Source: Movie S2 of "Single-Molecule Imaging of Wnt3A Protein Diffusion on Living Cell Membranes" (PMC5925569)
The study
The authors tag purified Wnt3A with a far-red dye, add it to living Drosophila cells and use single-molecule fluorescence microscopy to ask whether and how it interacts with the plasma membrane, with or without Frizzled receptors.

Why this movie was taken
It is a control. Bovine serum albumin (BSA) carrying the dye ATTO680 replaces labelled Wnt3A; labelled proteins were added at 1–2 nM. The cells are Drosophila S2 cells, which do not express Frizzled or Wnt, plated on concanavalin A so that they flatten, with a rounded region near the nucleus and a thin cytoplasmic skirt. One panel: the first frame is a white-light image, and later frames show ATTO680 fluorescence (grey; bright is signal) under highly inclined laser illumination. A grey line drawn on the fluorescence frames probably marks the cell edge; the paper does not say so. Printed clock 0.00 to 1.28 s, about 20 ms per frame. Scale bar 10 µm.

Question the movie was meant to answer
What fluorescent signal, if any, appears on or around the cell when labelled BSA is added, and how does it behave over time?

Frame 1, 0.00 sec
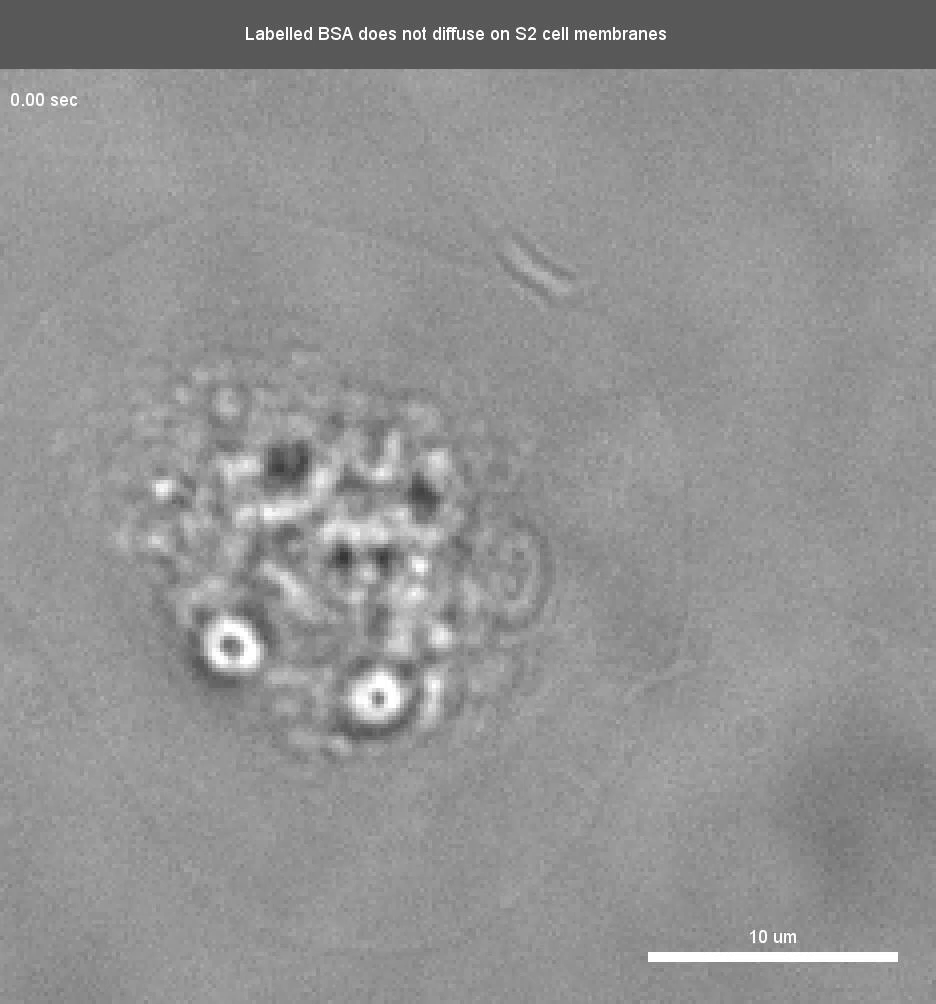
This Drosophila S2 cell has spread on concanavalin A, a lectin that in other work grips mannose-rich surface glycoproteins and lets actin push the margin outward. Its organelles stay crowded in a granular centre about 16 µm across, while a faint outer contour suggests a nearly featureless skirt reaching roughly 30 µm overall. Contrast here comes from refractive differences, so the two strongly refractile round bodies at the edge of the centre are probably lipid droplets or vacuoles; the nucleus cannot be picked out with confidence. The thin skirt offers a broad, flat stretch of plasma membrane on which single molecules can be followed.

The experiment asks whether that membrane captures a protein with no specific reason to bind. Wnt3A carries a palmitoleate lipid that could associate with the bilayer even without Frizzled; BSA lacks a membrane anchor, so it controls for non-specific sticking of protein or dye. Free BSA should cross about 2 µm in a 20 ms exposure and blur into background, whereas membrane-held molecules would form spots that wander and stuck ones would stay put.

The cell looks well spread and intact, but this white-light frame cannot yet show where any BSA is.

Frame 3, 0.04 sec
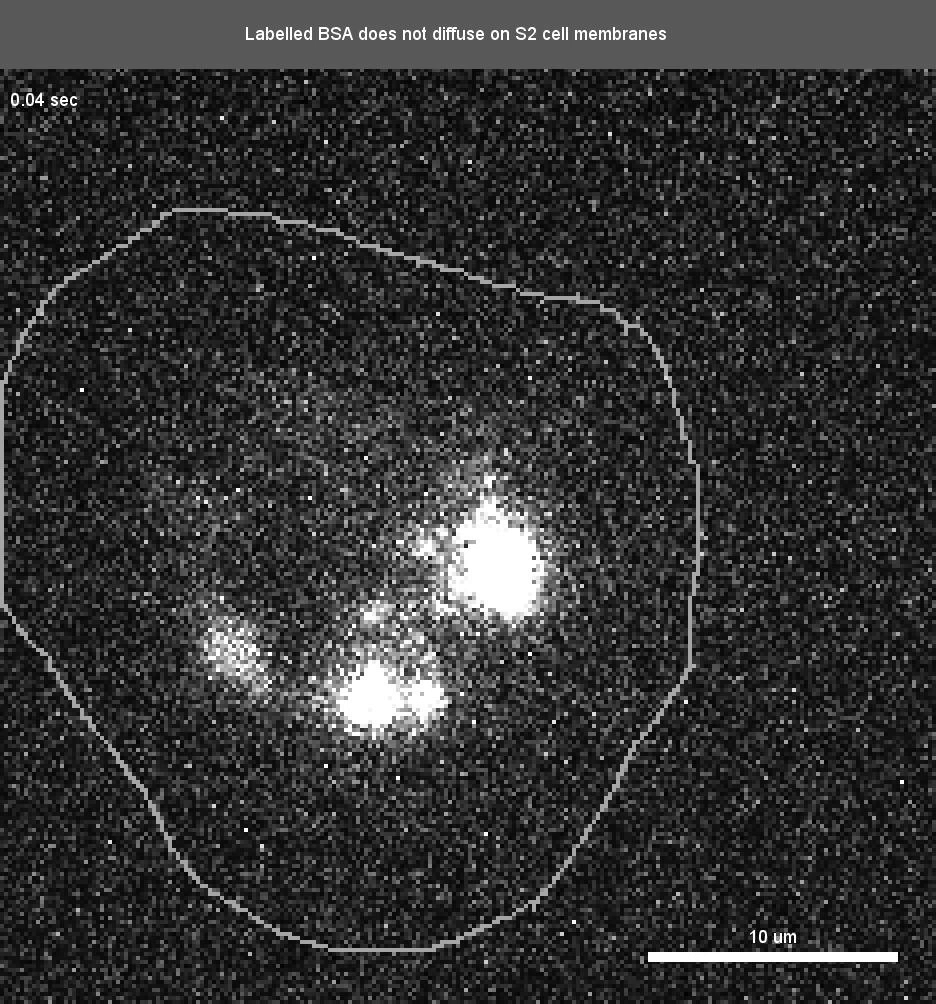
The skirt membrane shows no convincing captured BSA. Within the probable cell edge it carries only a faint glow, strongest beside the organelles and fading to nearly the level of the medium about 5 µm outward. Light spilling from the bright centre, or slightly thicker cytoplasm there, would fade like this, whereas BSA coating the membrane should light the skirt more evenly up to its edge. The isolated bright pixels occur inside and outside the cell, so they are probably camera noise rather than molecules. One frame cannot exclude rare or brief binding, but there is no crowd of membrane-held spots.

The strong far-red signal sits in the cell's granular centre. The brightest patch, with a core about 3 by 3.5 µm, matches a faintly ringed round body at the centre's edge; another covers one of the two refractile bodies and its neighbour, while the second refractile body is dimmer. Patches this large and intense are not single fluorophores. They could be autofluorescent lysosomes or vacuoles, or compartments holding endocytosed BSA; S2 cells are haemocyte-like and phagocytic (PMC3084738). Without an unlabelled cell, the two cannot be separated. The signal appears because imaging switched to fluorescence, not because uptake happened in 40 ms.

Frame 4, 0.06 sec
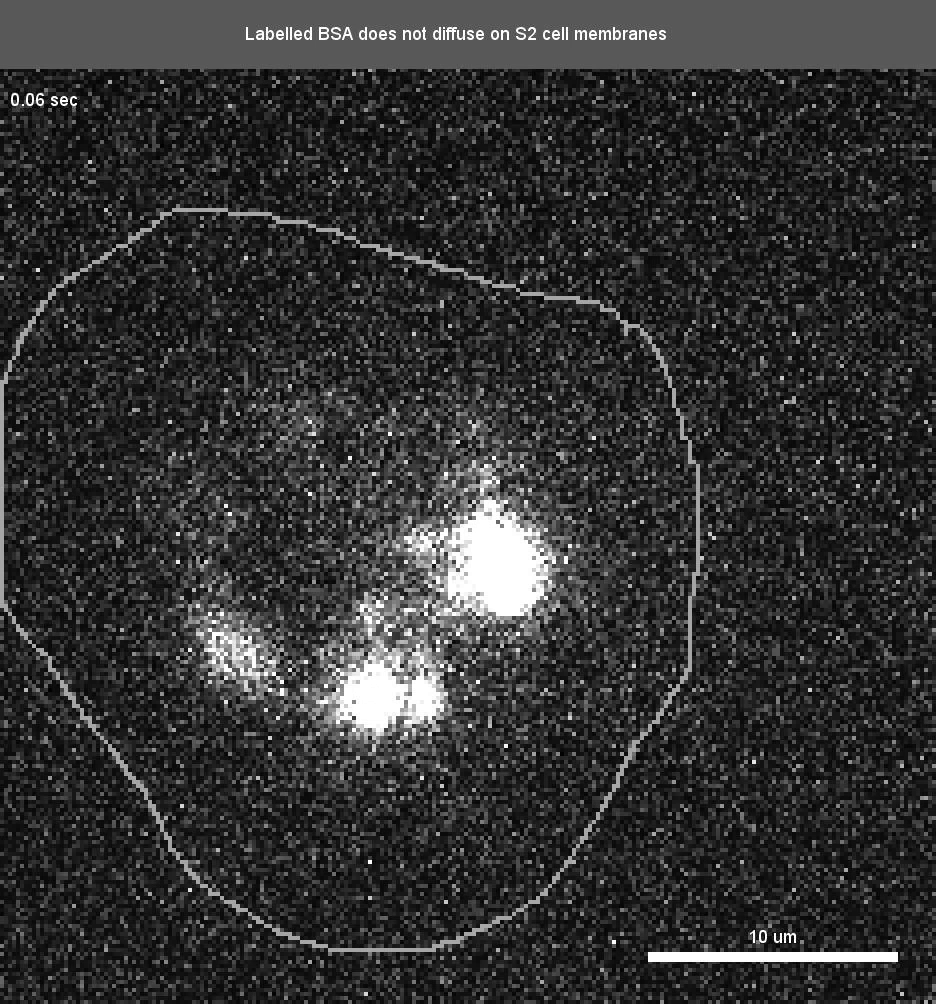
The skirt membrane still holds no convincing BSA. A lipid-anchored protein diffusing at about 1 µm²/s, a typical value from other membranes, would move only about 0.3 µm in 20 ms, so a captured molecule should reappear close to where it was, unless it detached or its dye went dark. No spot in the skirt does this. The bright pixels scattered across cell and medium mostly fail to recur, and each is narrower than the blur of a single fluorophore, which strengthens the camera-noise reading.

The bright compartments in the granular centre keep their positions and shapes, and the small changes at their ragged edges look like photon noise. Their signal therefore belongs to stable structures rather than BSA passing through. Even a moving endosome or lysosome would barely shift in 20 ms, so this stillness cannot separate autofluorescence from endocytosed BSA.

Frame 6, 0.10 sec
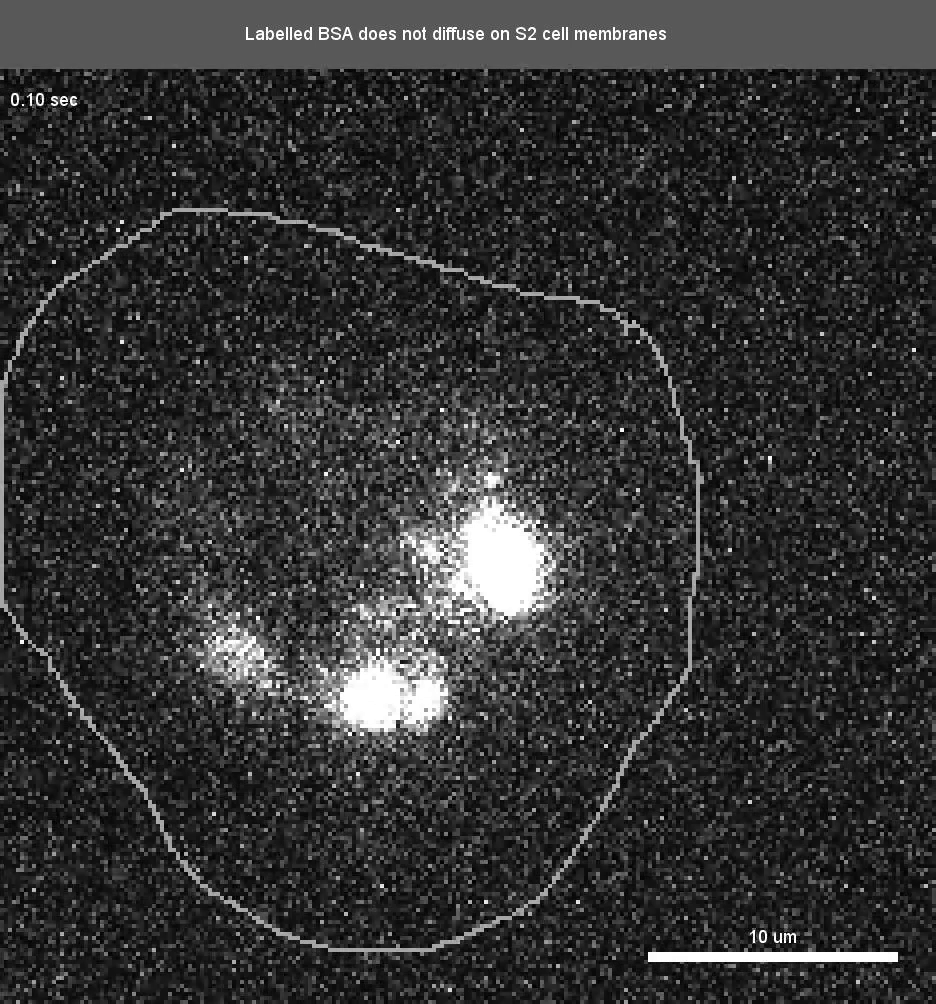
The S2 cell's skirt membrane still captures no trackable BSA. Across three consecutive exposure intervals, no spot there persists or moves in short linked steps, as a lipid-held protein would. The result argues against a dense, lasting membrane-bound population, though about 60 ms is too short to exclude rare binding.

The large compartments in the granular centre also hold their positions, and their small brightness changes are no bigger than frame-to-frame flicker. The cores of all but the dimmest are saturated on this display, so modest bleaching could go unnoticed.

A small spot beside the brightest compartment, about 0.6 µm wide, is clearest at 0.08 and 0.10 s but is present in the same place in every exposure since 0.04 s. It is immobile, and broader than the blur of about 0.35 µm expected of one dye, so it is probably a small organelle with the same kind of signal as its neighbour rather than a single stuck BSA molecule.

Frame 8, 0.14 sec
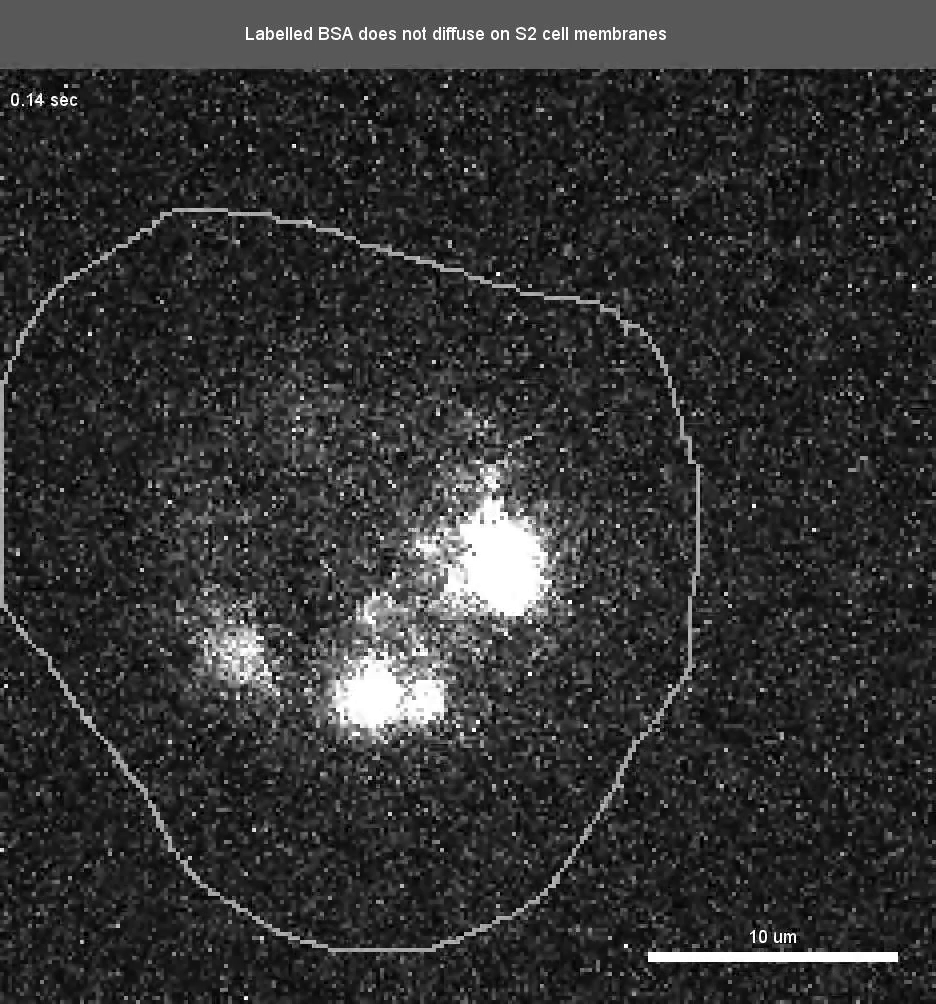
The S2 cell's skirt still shows no captured BSA, now over five consecutive fluorescence intervals: no spot there persists or can be linked from one exposure to the next more often than chance would allow. The membrane therefore still shows no sign of a lasting mobile BSA population, although sparse or very brief contacts could be missed.

The small spot beside the brightest compartment dims at 0.12 s and recovers at 0.14 s without vanishing or moving. A single dye would be either lit or dark, so this partial flicker fits photon noise on a dim, fixed organelle.

The large compartments stay in place. The dimmest one, which is not saturated and so could reveal fading, shows no drop beyond flicker. This 40 ms is too short to reveal slow bleaching or to separate autofluorescence from endocytosed BSA.

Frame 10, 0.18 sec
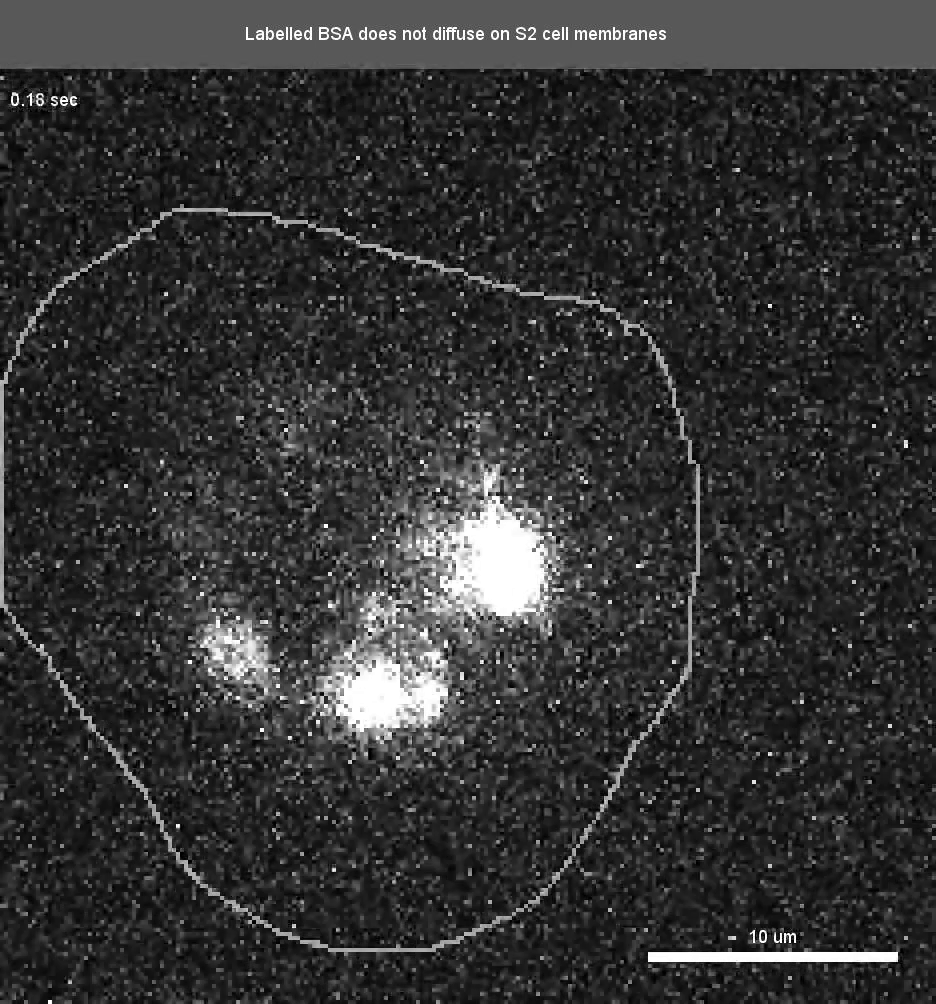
The S2 cell's skirt membrane still holds no trackable BSA, now across seven consecutive fluorescence intervals. Isolated bright pixels continue to appear and vanish both inside the probable cell edge and outside it, without linking into a path.

The granular centre does carry weak, stable signals beyond its large compartments. Two small sources sit against the brightest one: the spot followed since 0.04 s, which now reads as a short extension because it merges with the compartment's halo, and a second of similar size on the side facing the cell's interior. Neither moves or disappears, so both are probably small neighbouring organelles or parts of the same compartment. A faint haze on the far side of the centre also recurs. It probably comes from the thicker, organelle-rich cytoplasm, including out-of-focus light, rather than from surface-bound BSA.

The smaller of the paired compartments looks slightly less saturated at 0.18 s while the larger does not, so this is flicker and does not establish bleaching.

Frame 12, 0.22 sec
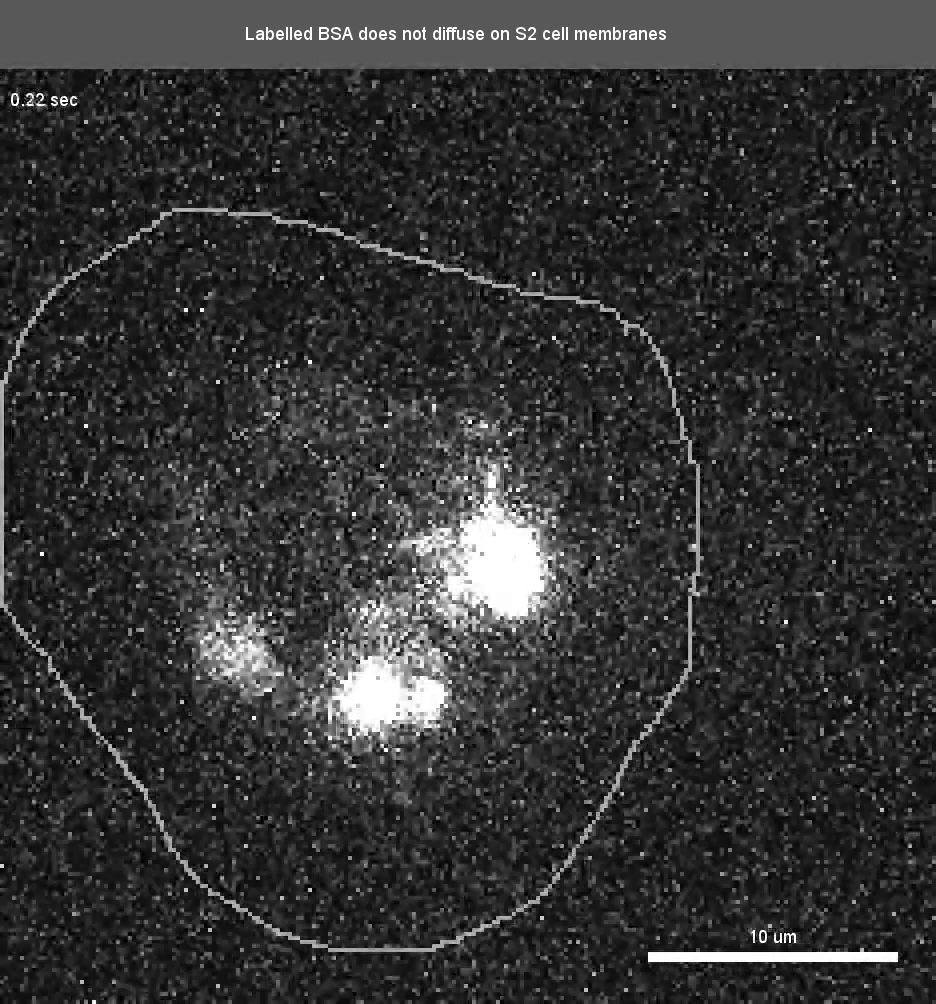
The S2 cell's skirt membrane still captures no BSA that can be followed, now through nine consecutive fluorescence intervals. A few bright single pixels appear there at 0.22 s, but none has a counterpart nearby at 0.20 s, so they look like the same noise seen over the medium.

In the granular centre, the smaller member of the paired compartments recovers most of its saturated area. Its slight dimming at 0.18 s was therefore flicker, not the start of bleaching. The short extension from the brightest compartment persists through 0.20 and 0.22 s, and so does the small source on that compartment's inward-facing side, supporting fixed structures. Each is broader than a single-dye spot, so each is more likely a dim organelle or part of the compartment than stuck BSA. None of this shows whether the stored signal is autofluorescence or endocytosed BSA.

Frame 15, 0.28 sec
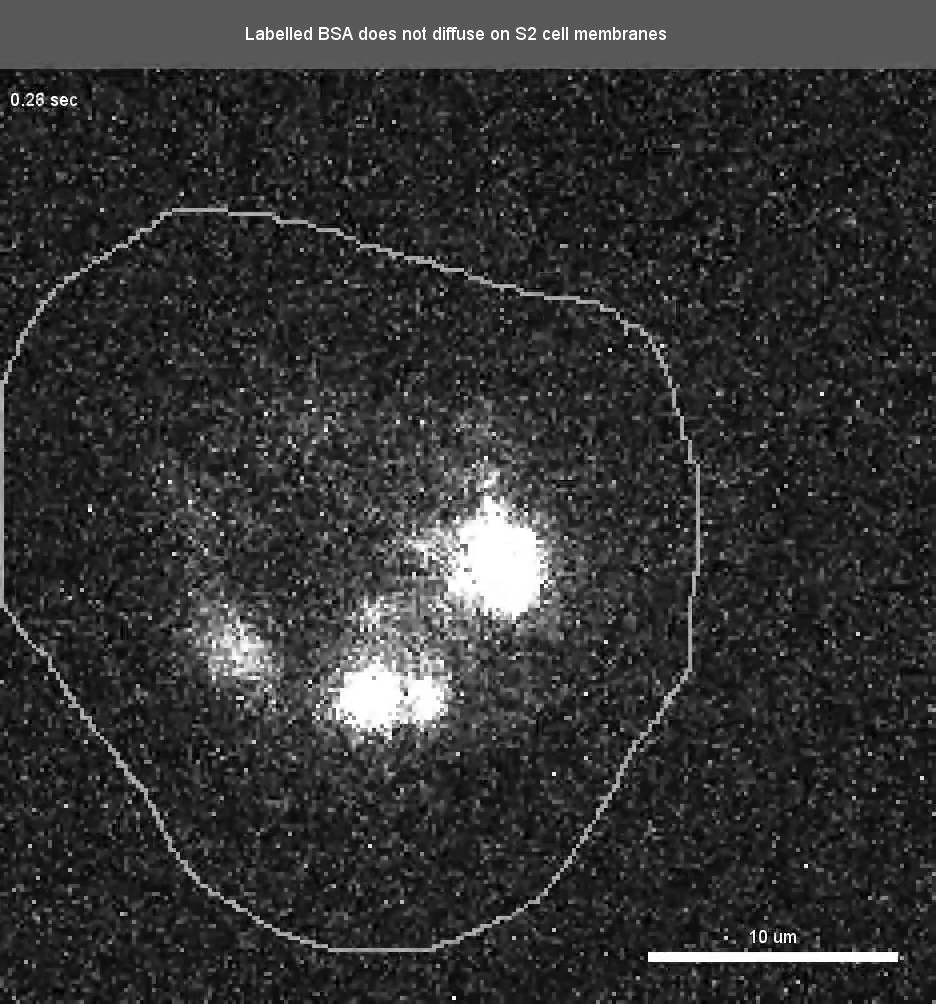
The S2 cell's skirt membrane still captures no BSA that can be followed, now across twelve consecutive fluorescence intervals (about 0.24 s). At 1 µm²/s, a membrane-held molecule would typically travel about 1 µm in that time, as a chain of small steps, and no such chain appears. A lasting mobile population is therefore increasingly unlikely, although rare or very brief contacts remain possible.

The organelles in the granular centre also stay put. The paired compartments are separated by a narrow dimmer gap that has been there since 0.04 s and only looks sharper in some exposures. Their centres stay about 2.3 µm apart, so they are two abutting bodies, not one dividing or two separating. Between them and the brightest compartment, a weak patch roughly 1 µm across has also kept its place since 0.04 s. It is too broad for one dye and is probably another dim organelle. The short extension is unchanged within its flicker.

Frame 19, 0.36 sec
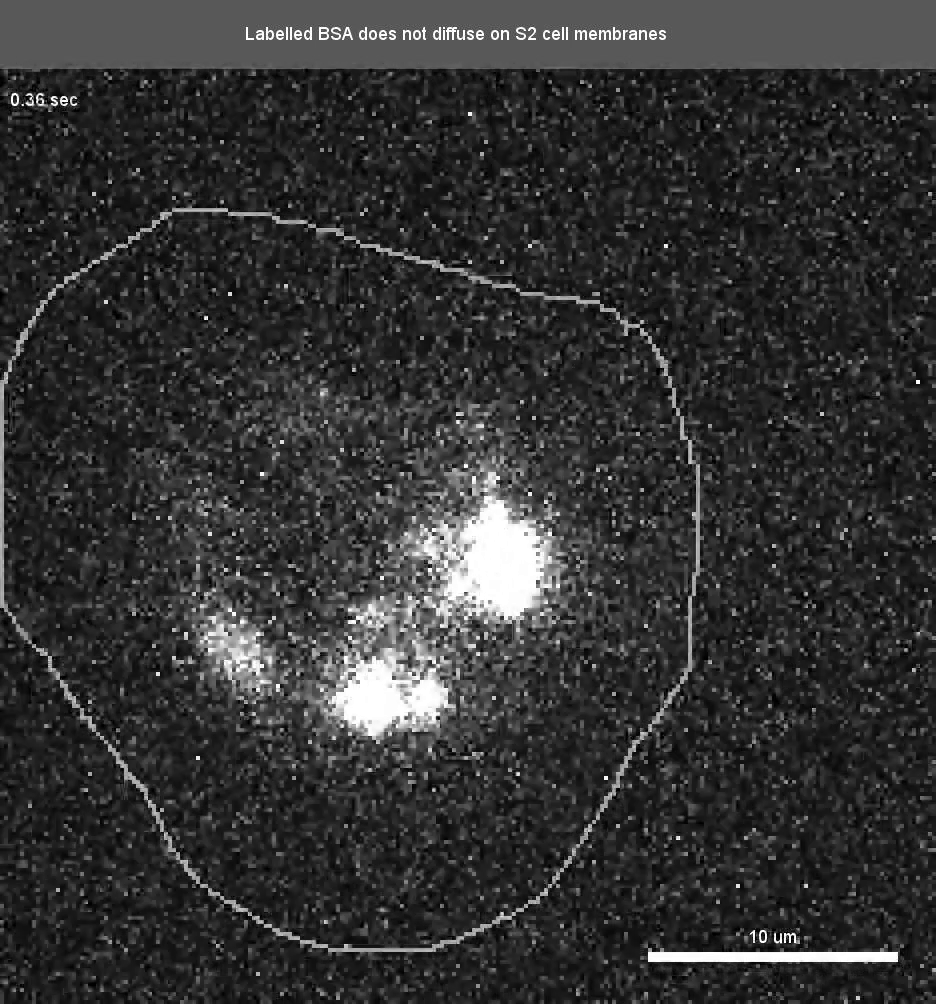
The S2 cell's skirt membrane still captures no BSA that can be followed, now through sixteen consecutive fluorescence intervals (about 0.32 s). A short, pixel-wide streak beside the paired compartments appears only at 0.30 s. It has no neighbour in the next exposure to link to, so it is probably noise, although one very brief contact cannot be ruled out.

The organelles in the granular centre hold their arrangement. The extension from the brightest compartment and the dim patches beside and between the large compartments all recur in place. In other cells, motor-driven vesicles move at up to about 1 µm/s, which since 0.04 s would give about 0.3 µm. The large compartments hold position to within about 0.03 µm, so they are not in sustained transport, and even movement at a fifth of that speed should have shown. Being parked suits either autofluorescent lysosomes or BSA-laden compartments.

